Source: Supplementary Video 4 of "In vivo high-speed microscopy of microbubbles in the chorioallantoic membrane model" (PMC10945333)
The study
The authors inject Definity microbubbles (a clinical ultrasound contrast agent) into the circulation of living duck embryos grown outside the shell, apply focused ultrasound to the chorioallantoic membrane, and film the small vessels at high speed while recording acoustic emissions.

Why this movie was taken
It is one of several single-vessel examples covering different pressures and vessel sizes. Here a 41 µm diameter vessel receives one 5 ms pulse (1.04 MHz, 2 MPa peak negative pressure). Single brightfield panel, 40x objective, no fluorescent marker; red blood cells are seen inside the vessel. Recorded at 10,000 frames/s with a 2 µs shutter, too slow to resolve individual bubble oscillations. The printed clock runs from -5.3 to +14.9 ms; zero is presumably ultrasound onset. The file has fewer frames than 0.1 ms steps would give, so use the clock for timing. No scale bar.

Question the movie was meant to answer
What happens to the microbubbles, the vessel wall and the blood cells before, during and just after the ultrasound pulse, and where and when?

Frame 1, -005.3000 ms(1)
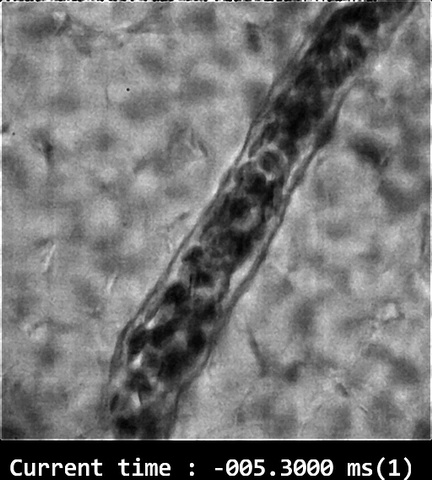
This is a small vessel of the duck chorioallantoic membrane, the embryo's gas-exchange organ, where blood flows just beneath a thin epithelium to take up oxygen. The wall is probably little more than endothelium with a sparse perivascular coat, and it normally keeps cells and plasma inside while pressure from the embryonic heart drives flow. It is intact here, with two continuous thin outlines and no blood cells in the surrounding tissue. Densely packed red cells, dark probably because haemoglobin absorbs the light, fill the core; avian red cells are nucleated and oval. A paler strip between them and the wall, clearest along the lower right side, fits a plasma layer with few cells. One frame cannot show flow direction or whether this is an arteriole or a venule.

Definity microbubbles are lipid-shelled gas spheres, mostly a few micrometres across, so they should travel among the red cells. I cannot identify one with confidence: the ring-shaped object in the upper lumen could be a bubble or a red cell seen through defocus. The vessel is at its pre-ultrasound baseline. The pulse will make any bubbles expand and collapse, testing whether they push cells aside, strain the endothelium or breach it.

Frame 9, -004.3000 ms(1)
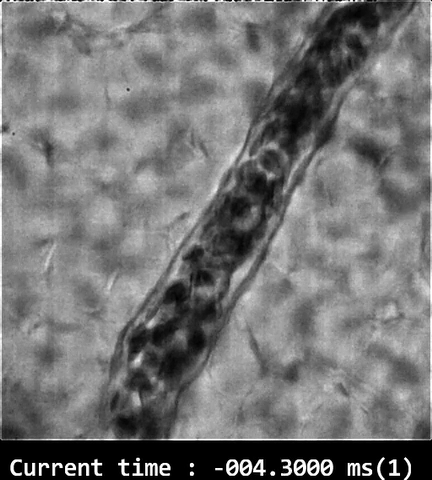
The vessel stays at rest over this millisecond, with ultrasound onset still about 4 ms away, but its blood is not stalled. The red cells creep together toward the upper end by roughly 0.5-0.8 µm, scaled to the 41 µm vessel width, while keeping the same neighbours. That is about 0.6-0.8 mm/s, the same along the whole visible length, as expected for slow flow driven by the embryonic heart. Both wall outlines hold their shape and no blood cell appears in the surrounding tissue.

The ring-shaped object in the upper lumen keeps its place among its neighbours, which does not settle whether it is a bubble or a red cell. This slow creep is a useful control: heart-driven flow barely rearranges these cells in a millisecond, so faster movement of cells or wall after onset would probably reflect ultrasound and bubble activity.

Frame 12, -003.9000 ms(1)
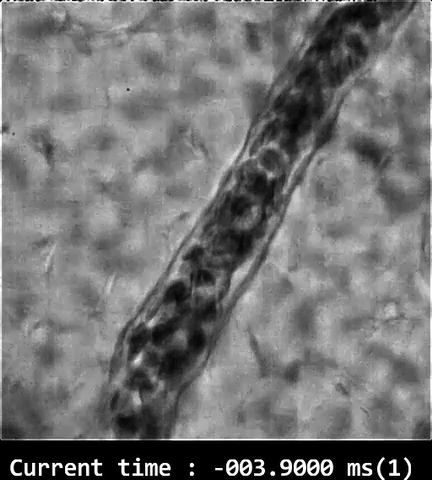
The vessel is still at its resting baseline, about 3.9 ms before the presumed ultrasound onset. The red cells keep their neighbours and continue the same slow creep toward the upper end, only about 0.3 µm here, both walls hold their outlines, and the cell-poor plasma gap beside the wall keeps its shape. No blood cell has crossed into the tissue; the slight mottling there is a video-compression effect, not plasma leaking out.

Over 0.4 ms neither the wall nor the packed cells jump, on the sub-millisecond timescale on which bubble activity could act. If there are microbubbles among these cells, they are not visibly disturbing them, as expected without a sound field to drive them.

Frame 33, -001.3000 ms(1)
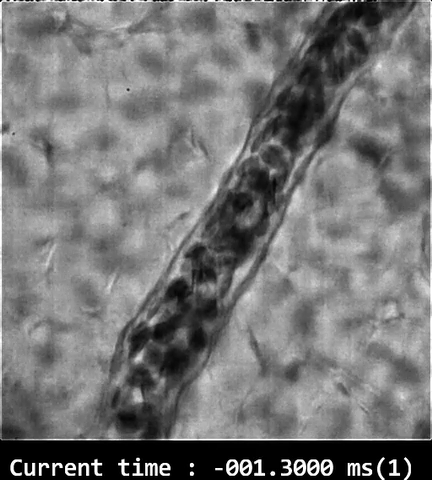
Blood keeps flowing slowly and steadily through this vessel. Over 2.6 ms the red cells shift together toward the upper end, largely keeping the same neighbours, while both walls stay put. Scaled to the 41 µm width, cells along the visible length move about 1.5-2.4 µm, or roughly 0.6-0.9 mm/s, the same speed as before. The steady drift fits flow driven by the embryonic heart, though so short a window samples only a small part of a heartbeat, and direction alone does not tell arteriole from venule. It does tell which side is which: the lower end is the supply side of this segment at rest.

The ring-shaped object travels with its neighbours and is roughly 15 µm across, much larger than most Definity bubbles. I now think it is probably a red cell outlined by refraction. With onset still 1.3 ms away, neither wall bulging nor escaped cells are visible. Pulse effects must be separated from this slow, one-way drift.

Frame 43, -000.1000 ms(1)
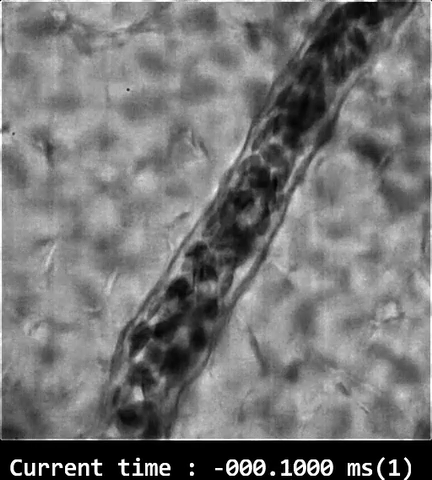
The vessel is still in its resting state 0.1 ms before the presumed onset, and this is effectively the last look at undisturbed tissue. The red cells keep their order and neighbours and shift toward the upper end by about 0.8-1.2 µm over 1.2 ms, which continues the slow drift at essentially unchanged speed. No cell jumps or deforms, as expected if heart-driven flow is the only force acting.

Both wall outlines are continuous, the plasma gap keeps its shape, and no blood cell lies outside the vessel. The dark, spindle-shaped thickening on the right wall, beside the upper lumen, stays put while blood passes, so it belongs to the wall; it is probably the nucleus-containing part of an endothelial or perivascular cell, and makes a good landmark for wall displacement. No microbubble is identifiable, but a few-micrometre sphere could easily hide among these light-absorbing cells, so bubbles may be present.

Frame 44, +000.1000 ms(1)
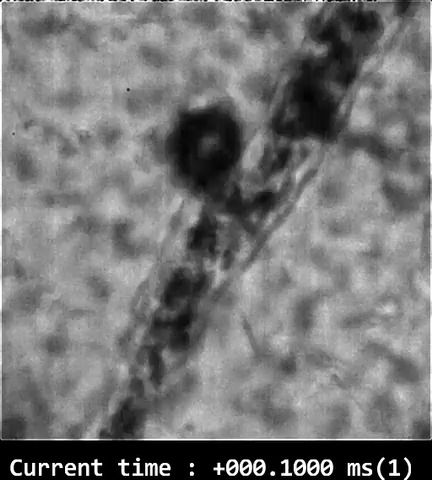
Ultrasound has begun to drive microbubble gas, and within 0.2 ms the vessel's resting order has gone. A gas body, sharply dark-rimmed because gas refracts light strongly, now lies beyond the former left wall, joined to the lumen by a dark neck. It is roughly 45-50 µm across, wider than the vessel and far larger than a Definity bubble, so it probably reflects violent expansion, perhaps after several bubbles merged. The 2 µs exposure blurs about two acoustic cycles, so this is an averaged outline.

The left wall is interrupted at the neck and displaced outward below it, suggesting the gas has breached the endothelium; a thinly stretched wall around the gas remains possible in this projection. Red cells have broken into clumps with pale gaps, far beyond the earlier slow drift, probably driven by bubble-generated flow. Nearby tissue also shifts, so the force reaches past the vessel. Escaped blood cells cannot be identified confidently yet.

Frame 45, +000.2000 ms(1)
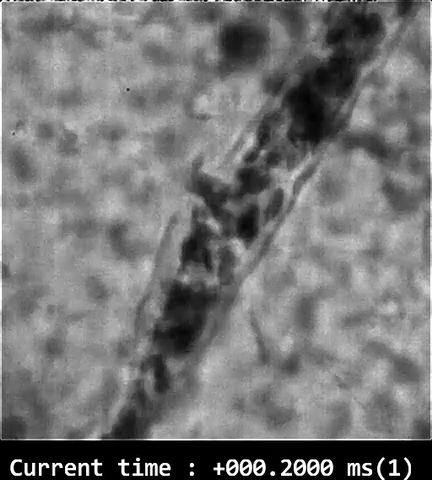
The breach reading gets stronger now that the gas has left the wall. The left endothelial outline stays interrupted over roughly 40-50 µm where the neck was, and a dark tongue continuous with the lumen's red cells pokes through the gap, ending in a thin tip in the tissue. This is probably blood starting to escape, perhaps drawn along by the departing gas, though a torn flap of wall could look similar.

A rounder, blurred gas body about 30 µm across now lies outside the vessel, farther along its left side. If it is the same bubble, it travelled about 70 µm in 0.1 ms, about 0.7 m/s, hundreds of times faster than the blood flow; radiation force or collapse-driven jetting could do this. Its blur suggests it has changed depth, and it could instead be a second bubble.

The tissue the gas occupied has closed again, leaving no cavity, so it rebounds quickly. The right wall remains continuous, while red cells beside the breach are separated into individual ovals.

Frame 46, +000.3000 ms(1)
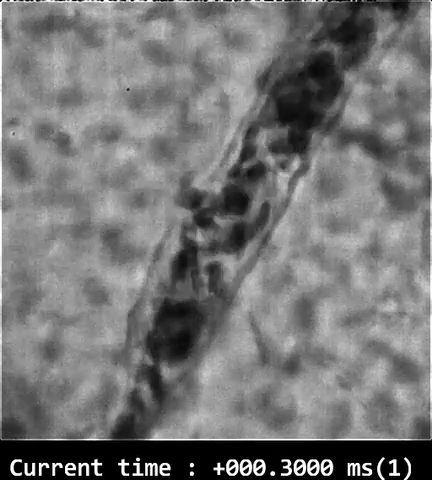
The extravascular gas body is no longer in view. It was last seen about 25 µm from the edge of the field and heading toward it; at 0.7 m/s it would have left the field within this 0.1 ms, so departure is the simplest explanation. Collapse into unresolvable fragments or a move in depth would look the same. The tissue it occupied shows no lasting cavity.

Inside the vessel, red cells beside and below the breach move toward the lower end, against the pre-pulse drift. A dark cell next to the gap and the slender cell along the right wall shift roughly 10-15 µm, about 0.1 m/s, or more than a hundred times resting flow. The surrounding tissue on both sides of the vessel now sits roughly 3 µm toward the upper end of its resting position, far beyond the breach, probably pushed by the sound field or dragged by the violent bubble. Bubble-driven flow is the likely cause of the reversal: fluid could be rushing back where the gas had pushed it aside, or gas hidden in the dense upper clump could push cells along.

The tongue has shortened into rounded, cell-sized bodies at the gap, which favours red cells over a wall flap. They have not spread into the tissue, so this is still limited escape. The left wall remains interrupted, and its lower part bows outward by about 10 µm; the right wall appears continuous.

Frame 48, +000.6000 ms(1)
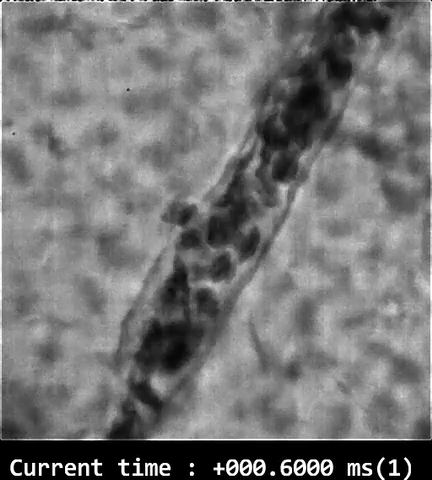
Blood is still being driven toward the lower end of the vessel, against its pre-pulse drift, and some is being pushed out at the breach. The dark cell beside the gap and the slender cell by the right wall each move about 15 µm in 0.3 ms. That is roughly 0.05 m/s, slower than before but still tens of times resting flow. In a lumen this narrow, viscosity should stop a single jolt within about 0.1 ms, so something probably keeps pushing: gas hidden among the cells, acoustic streaming, or the stretched wall recoiling.

A pair of cell-sized bodies in the gap has moved about 10 µm downward and outward and now lies mostly beyond the wall line, its outer end tapered. This is the clearest sign yet of red cells leaving, though they remain at the opening and may partly plug it. The packed upper clump is loosening, and its cells refill the lumen beside the breach. The left wall stays open, the right wall looks continuous, and no gas body is identifiable.

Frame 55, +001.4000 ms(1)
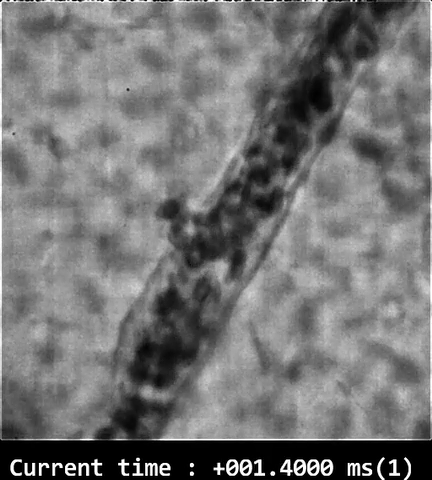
Blood keeps moving toward the lower end of the vessel, but more slowly, and the escape route now fills with cells. Red cells entering from above travel about 20 µm in 0.8 ms (roughly 0.025 m/s) and those passing the breach about 15 µm, still more than ten times resting flow. Cells below the breach are moving away from it, so leakage alone cannot explain the flow; an imposed push, perhaps streaming or hidden gas with the pulse still on, or slow elastic recoil, remains likely.

The dark cell at the opening moves about 5-7 µm farther outward and rounds up, losing its taper, as an elastic red cell would once through a tight gap. A second cell shifts from the lumen into the opening behind it, and others crowd there, so the hole is probably partly plugged. The upper clump has loosened into distinct cells. The left wall stays open and bowed below the breach, the right looks continuous, and no gas body is identifiable.

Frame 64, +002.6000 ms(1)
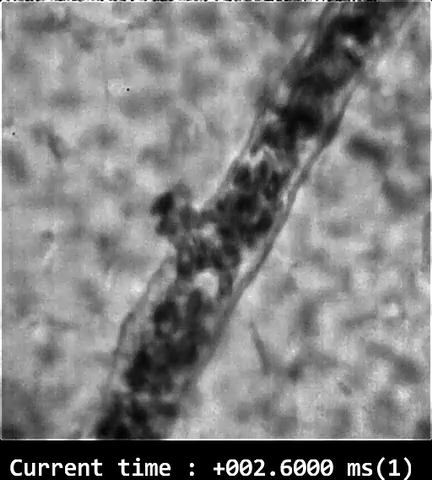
Blood is still leaking into the tissue: at least three or four cell-sized bodies now cluster beyond the left wall line, joined to the lumen's blood through the gap. The leading dark cell moves about 4-5 µm farther out, while cells that were in the opening follow and spread around it. The packed cells therefore slow the leak but do not seal it, so the earlier plug reading was too strong.

The reversed flow keeps fading. Cells entering from above travel about 15-17 µm in 1.2 ms (roughly 0.014 m/s), but those below the breach move only about 7-8 µm. Escape through the gap probably takes part of that difference; crowding beside the breach and the wider lower lumen could account for the rest. Slowing while the 5 ms pulse should still be on fits relaxing elastic recoil or dwindling bubble activity better than constant streaming. The wall stays open and bowed below the gap, the right wall looks continuous, and no gas body is identifiable.

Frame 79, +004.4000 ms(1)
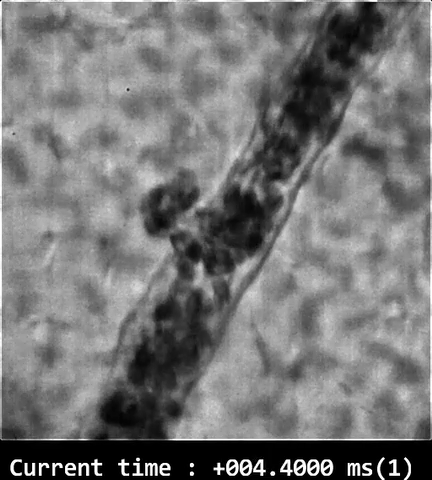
Blood now starts to approach the breach from both sides. Cells above keep pressing toward it, moving about 11-18 µm in 1.8 ms (roughly 0.006-0.010 m/s, down from about 0.014). The column below stops and turns round: the lowest visible cells reverse first, by about 2.2-2.6 ms, and those nearer the breach by about 3.7 ms. By the end they rise toward it at roughly 0.002-0.004 m/s, already a few times resting flow, although net shifts stay below about 5 µm. The lower end was the supply side before the pulse, so this is probably heart-driven flow recovering its original direction, now with a hole to drain into. The lower segment, slightly pinched just after onset, is now somewhat wider than at rest.

At the opening, a stretched cell first bridges the lumen and the escaped group, then detaches from the lumen side and swings out to join the others. The escaped cells round up into a compact cluster about 35 µm across, its outer edge some 6 µm farther out. A pale gap now separates most of it from the luminal blood, so the cell bridge has broken. Plasma, or wall margins drawing together, could fill that gap, so sealing is not shown; a pointed group of cells already sits at the opening. No gas body is identifiable although the pulse should still be on.

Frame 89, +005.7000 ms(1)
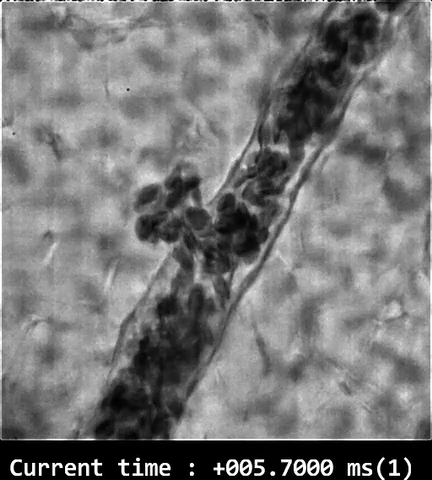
Blood goes on leaking after the pulse should have ended at 5 ms, so the escape no longer needs ultrasound; pressure in the vessel and relaxing elastic tissue probably drive it. Cells again bridge the pale gap at 4.7 ms, and by 5.7 ms a rounded red cell lies in the opening, between lumen and cluster. The broken bridge noted earlier was therefore temporary, not a step toward sealing.

Between 4.9 and 5.1 ms the cells, wall and tissue abruptly sharpen, undoing the blur that appeared at onset. Either tissue pushed in depth by radiation force returns toward focus, or sound-induced optical blur stops. Both make this the visible end of the 5 ms pulse and support zero as its start. At least five escaped cells now appear as separate ovals, without obvious lysis, and the cluster's outer edge lies about 4 µm farther out, though some of that may be refocusing.

Cells above the breach move about 6-11 µm toward it (roughly 0.007 m/s). The lower column also rises toward it, by about 5 µm at its lowest visible part but only 1-2 µm near the opening, so its cells are packing closer together. The left wall ends at two lips roughly 35-40 µm apart; the right remains continuous. No gas body is identifiable.

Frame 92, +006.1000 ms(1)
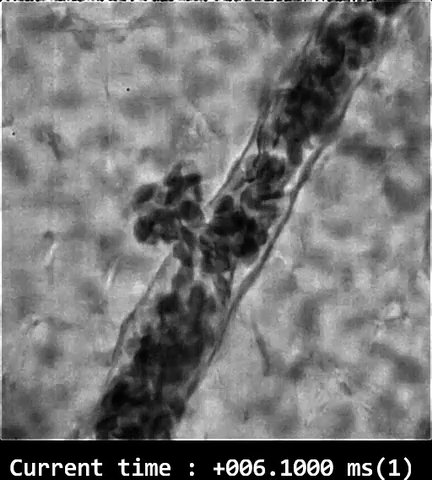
Blood is still escaping more than 1 ms after the pulse ended: the rounded red cell last seen in the opening has now completed its exit. It moves steadily outward by about 7 µm in 0.4 ms (roughly 0.017 m/s) and tucks against the escaped cluster, leaving a pale wedge behind it at the upper lip. Cells above advance toward the breach by only about 2-3 µm, the lower column rises 1-2 µm, and the crowded cells inside the breach barely move. Flow is therefore concentrated at the hole, as expected if vessel pressure and relaxing tissue push plasma through a narrow path and carry single cells with it.

The cluster's outer edge hardly advances, so the new arrival mainly packs it tighter; surrounding tissue probably resists its spread. Escaped cells look darker and less distinct, but brightness and grain change across the whole picture too, so I would not call it lysis. Slender cells, probably red cells seen edge-on, still sit at the lower side of the opening, so nothing shows sealing. The right wall remains continuous and no gas body is identifiable.

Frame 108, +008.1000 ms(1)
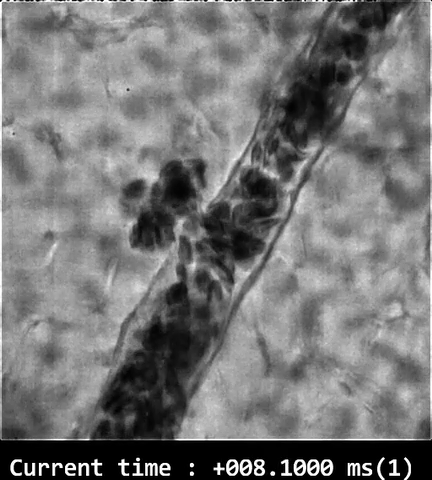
Blood keeps converging on the breach from both sides, and the supply side now moves as fast as the other. Cells above continue toward it against their pre-pulse drift, by about 8-11 µm in 2 ms (roughly 0.005 m/s). The lower column speeds up: its front rises about 7-10 µm and its lowest visible part about 13 µm, six to eight times faster than the resting drift in the same direction. With the pulse over for 3 ms, the hole is probably acting as a low-pressure outlet, fed by vessel pressure on both sides. The lower segment is also widening rather than narrowing, so recoil of its own wall is an unlikely main push.

The rounded escaped cell joins the upper part of the cluster by about 6.7 ms. Paler, flatter bodies then appear in the opening, probably red cells turned face-on, so each absorbs less light. The outer edge advances about 5 µm as the cluster separates into two lobes and a side cell; outflowing plasma could be parting them. A slender cell remains at the lower lip, probably a red cell about to follow, and the opening is not sealed. The right wall stays continuous.

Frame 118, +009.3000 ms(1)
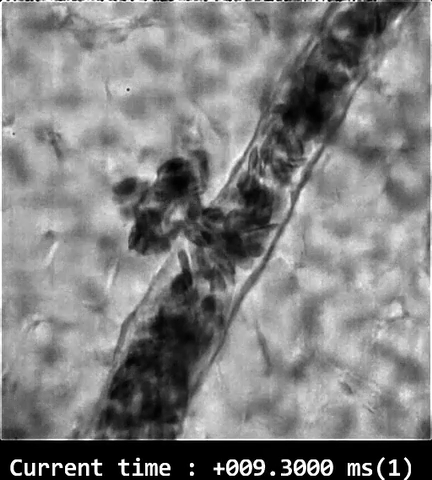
Blood keeps escaping more than 3 ms after the pulse should have ended, and the lower column now feeds the leak clearly. The pale rounded cell in the opening joins the underside of the upper lobe by about 8.4 ms. A slender oval cell at the lower lip follows: it turns rounder and paler, swings outward by 8.9 ms, then bends into a curved band against the other lobe. Its bending fits a flexible red cell wrapping around a plasma outflow; the small pale pocket it borders lacks a gas-like dark rim.

The cells behind it rise about 8 µm in 1.2 ms (roughly 0.007 m/s), faster than before, while those above approach at about 0.005 m/s. This supports an outlet draining both sides. More cells stretch past the upper lip, so blood again bridges lumen and cluster, whose outlying cell moves about 4 µm outward. Another slender cell waits at the lower lip, and the breach remains open.

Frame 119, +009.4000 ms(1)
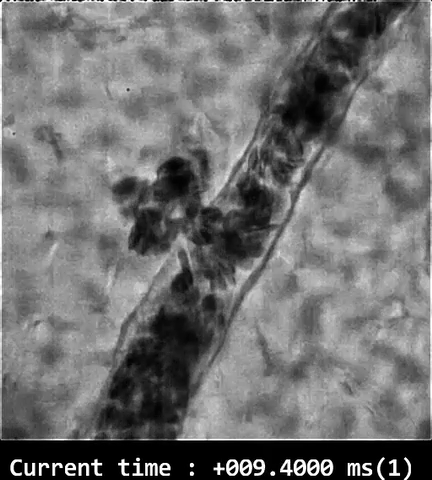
The leak has no visible new step in this 0.1 ms. At the 0.005-0.007 m/s measured just before, red cells should advance only about 0.5-0.7 µm, and those on both sides of the breach keep their places and neighbours to within about a micrometre. The slender cell waiting at the lower lip has not entered the opening, and the escaped lobes do not spread measurably. This rules out a fresh jolt like the one at onset, and fits slow, pressure-driven drainage with no active bubble.

Cells in the opening look darker and differently textured, but brightness and grain change at the same moment across motionless tissue, so this is an imaging or compression change, not a change in haemoglobin or cell shape. The curved band beside the pale pocket is now less distinct, so my earlier reading of a cell bending around a plasma outflow should be held more loosely. The pocket still lacks a gas-like rim, the breach stays open and the right wall remains continuous.

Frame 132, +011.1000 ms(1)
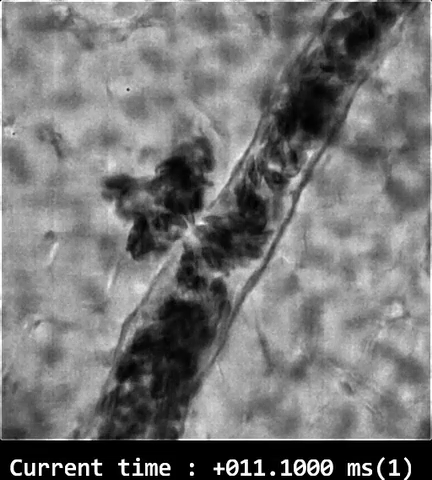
Red cells keep escaping, probably in ones and twos as pressure behind the breach pushes them through. The dark cell at the upper lip stretches outward from about 9.7 ms and by 10.6 ms has joined the underside of the upper lobe; a slender cell follows it into the cluster by 10.8 ms. The earlier pale pocket fills within 0.3 ms, supporting plasma rather than gas.

A bright spot then grows in the opening, and by 11.1 ms cells and pale streaks converge on it, leaving little dark connection between lumen and cluster. This is probably a plasma-filled passage between passing cells, perhaps with curved cell or wall edges focusing light. The lips drawing together could produce the same pattern, but earlier bridges broke and re-formed, so sealing is not shown.

Cells below still rise about 6-9 µm in 1.7 ms (roughly 0.004-0.005 m/s), while those above move only a few micrometres, so the lower column now contributes more visibly. The outlying escaped cell advances about 5 µm; the right wall remains continuous.

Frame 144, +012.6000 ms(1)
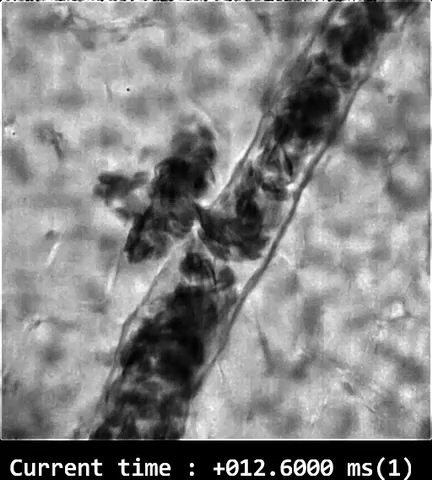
Red cells keep crossing the breach, so the narrowing at 11.1 ms was not a seal. By 11.3 ms a slender cell from below reaches the opening, and at 11.6 ms a pale oval body, probably a red cell seen face-on, lies within it. By 12.6 ms pale bodies fill the space between the escaped lobes, joining them, while a stretched dark cell at the upper lip again bridges lumen and cluster.

The bright pinch then returns, smaller, at nearly the same place. This suggests a fixed feature, perhaps a refracting free edge of the wall, which flexible cells squeeze past; wall margins may part for each cell and recoil.

The lower column rises about 7 µm in 1.5 ms (roughly 0.005 m/s), but a pale, probably plasma-filled gap now separates its leading cells from the opening, so that side's cell supply pauses. The cluster still grows: its outlying cell advances about 4 µm and its upper end about 6-7 µm. The right wall remains continuous.

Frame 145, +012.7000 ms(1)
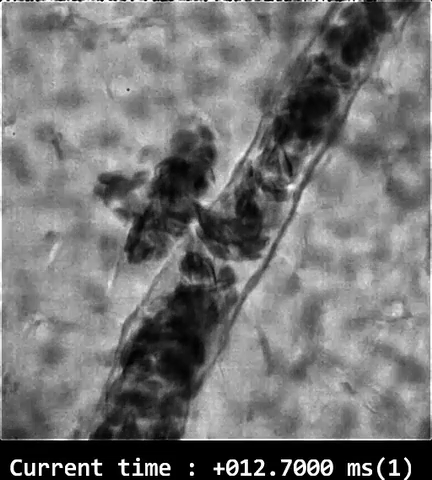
The leak takes no visible new step in this 0.1 ms, as expected for slow drainage: at about 0.005 m/s, red cells should advance only about half a micrometre. Cells on both sides of the breach keep their places and neighbours. The stretched cell at the upper lip still links lumen and cluster, and the pale, probably plasma-filled gap still separates the lower column's leading cells from the opening. Neither the wall nor the cells jump, so nothing here suggests renewed bubble activity.

Grain and contrast change across motionless tissue too, so the slightly smaller bright pinch is not evidence of closing. The bodies between the escaped lobes now look darker and streakier, so their paleness at 12.6 ms is weak evidence that they were red cells turned face-on. Rounded cells at the cluster's upper end have clearer outlines, compatible with escaped cells remaining intact. The breach stays open and the right wall continuous.

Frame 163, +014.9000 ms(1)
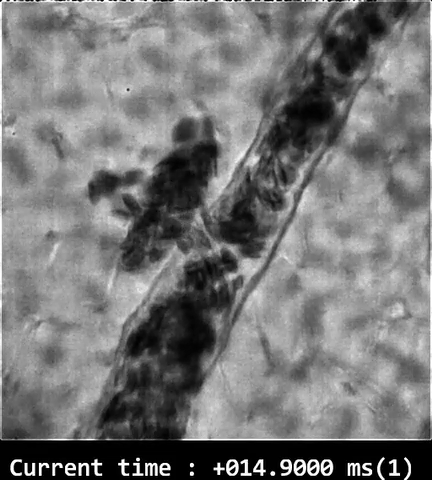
The lower column resumes feeding the leak, so the pause in its cell supply was brief. A stack of slender red cells, lying side by side as edge-on ovals do, rises about 12-14 µm in 2.2 ms (roughly 0.006 m/s). It crosses the pale gap by 13.8 ms, enters the opening by 14.2 ms and spreads between the escaped lobes by 14.9 ms. Meanwhile the upper-lip bridge thins as its outer cells join the cluster, leaving a pale cleft beside the upper luminal clump. The two sides thus seem to alternate, probably because only a few cells fit through at once.

A thin bright-and-dark line in that cleft could be a free wall edge or cells seen edge-on.

Outlying escaped cells advance 3-5 µm, and separate rounded and oval outlines argue against wholesale lysis. Almost 10 ms after the pulse should have ended, the breach is still open, the right wall looks continuous and no gas is identifiable. Clotting normally takes far longer than this, so continued bleeding is expected.

